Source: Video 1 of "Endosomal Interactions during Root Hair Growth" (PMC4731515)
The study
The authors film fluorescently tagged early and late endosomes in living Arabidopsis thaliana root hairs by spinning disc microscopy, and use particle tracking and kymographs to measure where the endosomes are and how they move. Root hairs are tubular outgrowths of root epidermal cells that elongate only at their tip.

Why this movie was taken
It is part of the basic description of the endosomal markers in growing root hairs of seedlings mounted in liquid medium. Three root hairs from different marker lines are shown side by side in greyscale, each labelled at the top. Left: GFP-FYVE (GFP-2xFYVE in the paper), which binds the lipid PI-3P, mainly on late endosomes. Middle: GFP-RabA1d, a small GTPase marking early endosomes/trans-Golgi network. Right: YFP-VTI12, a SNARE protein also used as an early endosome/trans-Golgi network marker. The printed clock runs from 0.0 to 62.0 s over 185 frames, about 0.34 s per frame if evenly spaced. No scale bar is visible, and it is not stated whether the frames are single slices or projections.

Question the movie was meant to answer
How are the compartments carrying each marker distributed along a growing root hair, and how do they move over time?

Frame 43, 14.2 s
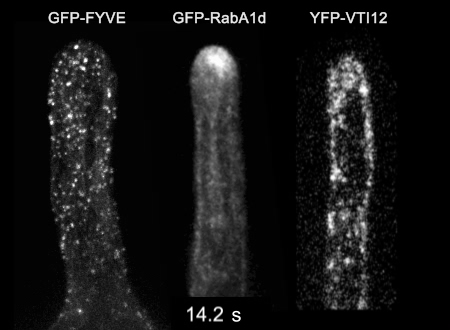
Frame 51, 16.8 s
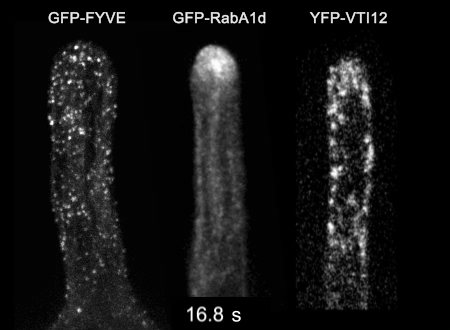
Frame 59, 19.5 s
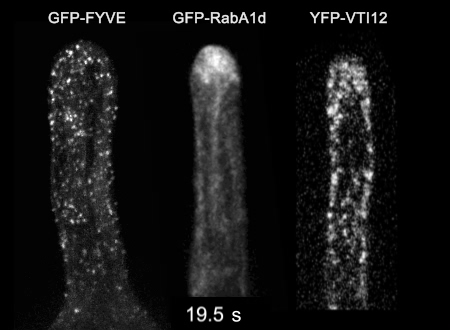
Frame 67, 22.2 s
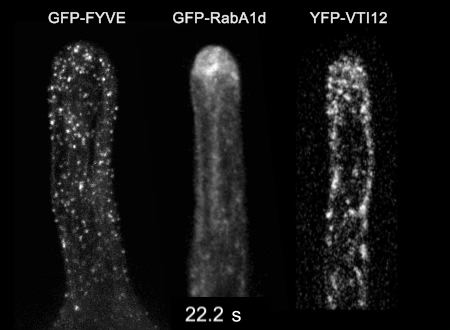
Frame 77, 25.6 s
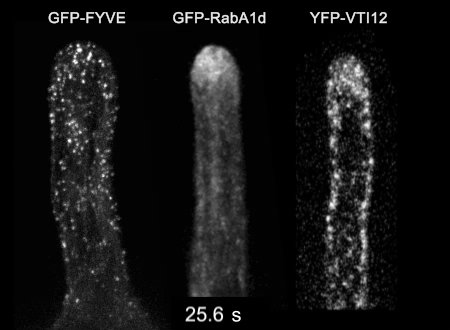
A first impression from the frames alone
TGN bodies queue repeatedly at one stretch of flank, with similar inward-hooked shapes. Seen: compact TGN clusters form at nearly the same level at about 14-17 s, 38.8-39.4 s and 48.5-49.5 s. After the first and third, the material becomes a strip whose tipward end leans into the shank (17.5 and 51.2 s), and each cluster eventually moves on or loosens. The notes link only the second and third. Inference: a fixed obstacle, tether or track junction may hold bodies there; the inward lean would fit a place where a transvacuolar strand meets the cortex. With three events in one hair, chance encounters are not excluded.

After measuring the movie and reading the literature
TGN bodies slow at one root-hair wall stretch
In one root hair, three groups of Golgi-derived compartments brightened at the same stretch of one side, where similar material was parked for much of the minute, but other stretches hold them just as often and such pausing is already familiar in plant cells.

Compartments of the trans-Golgi network, marked by YFP-VTI12, stream toward the base along both sides of this root hair. The first reader saw three clusters at one level of the left side. All three are there: y168-177 (frames 39-53), y172-178 (117-122) and y165-183 (141-152). The hair hardly moves and saturation is negligible. This is one hair and three events.

The evidence against a special site comes first. A map of slow motion does not repeat between early and late periods, and in the last period the site is not slow. Shuffled nulls give p from 0.018 to 0.125 for the brightness peak. Counting automatic tracks, 7 of 9 at the site contain a stop of 8 frames or more, but so do 7 of 7 lower on the same flank at y215-232 and 6 of 7 on the other flank at y205-222; only 1 of 11 does on the other flank at the site's own level. A direct count of convoys slowing as they cross could not be made, since no automatic track spanned the stretch. Hand-seeded paths show two convoys slowing from 4.6 to 1.9 pixels per frame and speeding up again.

The kymograph also changes the story. The site is not empty between events: faint, nearly stationary lines persist there, and the low-percentile image has a small inward bump. The inward hook is present in 31 of 37 time bins and brightens when a convoy arrives. It is the strongest such bump on the left flank, though the right flank has one nearly as lasting.

The best reading is ordinary stop-and-go streaming past one of several places where TGN material is parked. The cause is untested. A strand joining the cortex would fit the inner bump and the tip-ward inner tracks that end there, but the wall bends inward here and focus changes nearby, and neither actin nor ER is labelled.

In the paper, movie S2 shows late endosomes parking together, Figure 4 follows one stopping for about 40 s, and the VTI12 kymograph in Figure 3A has a standing band met by fast tracks, without comment. The table counts 45.7% of VTI12 movements as discontinuous; the model draws TGN bodies as moving continuously. Organelle pausing at cortical sites is established (review), while another root-hair TGN marker depended on actin, not microtubules. What is new is small: repeated bunching at one level of one hair. Dwell maps from several hairs with actin and ER co-labelled would decide it.

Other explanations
1) Chance encounters of slow bodies, about 30%. For: peak p 0.02-0.13, non-reproducible slowness, several equal slow zones. Against: brightness at the site ranks 0.92-0.99 in each period.
2) Wall shape or focus, about 15%. For: the left ridge bends inward at y160-185 (x about 335, versus 333 at y140 and 330 at y220) and the shank interior changes from clear to filled near y190. Against: left y210-225, where the wall bends outward, is equally slow; the lane followed the wall. Not separately tested.
3) A fixed obstacle that halts every body: not supported; at least 2 convoys cross it, and it is not the only slow level.
4) Drift, saturation, duplicate frames: excluded as the cause.

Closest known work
Nearest opened: PMC4731515 (source): VTI12 discontinuous motion and a standing kymograph band. Left as new: repeated clusters and a lasting inward bump at one flank level of one growing hair, without a shown cause.
PMC3402901 (review, passages): summarises stop-and-go Golgi (Nebenfuhr 1999), Golgi pausing on cortical microtubules (Crowell 2009), and pausing of several organelles at cortical microtubules (Hamada 2012). Same: pausing at cortical places. Different: not TGN convoys in root hairs. Originals not opened; Crowell unavailable.
PMC4180857 (passages): motility of RabA1d TGN vesicles in root hairs depends on actin and is not affected by oryzalin; notes endosomes have stationary phases.
PMC13680970 (passages): runs and pauses of organelles in leaf cells; anchoring to microtubules lengthens pauses.
PMC3953408 (passages): actin bundles and mitochondria in root hairs; no parking sites in the passages found.
PMC7322076, PMC10656550: openings only.

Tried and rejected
Three isolated queues with an empty site between: rejected. Hook limited to events 1 and 3: rejected. Site unique along the flank: rejected. Slow zones reproducible between halves: not found. Automatic count of convoys slowing as they cross: not achieved, 0 of 58 left tracks spanned the site, so its zero is no evidence either way. Fixed-window inner maximum: no distinctive site (0.77 at y165, 0.70 at y235). Inner-lane persistence by autocorrelation: site not exceptional (0.46-0.47 at 5 frames, versus 0.76 at y125 and 0.61 at y215). Drift, saturation, duplicated frames: excluded.

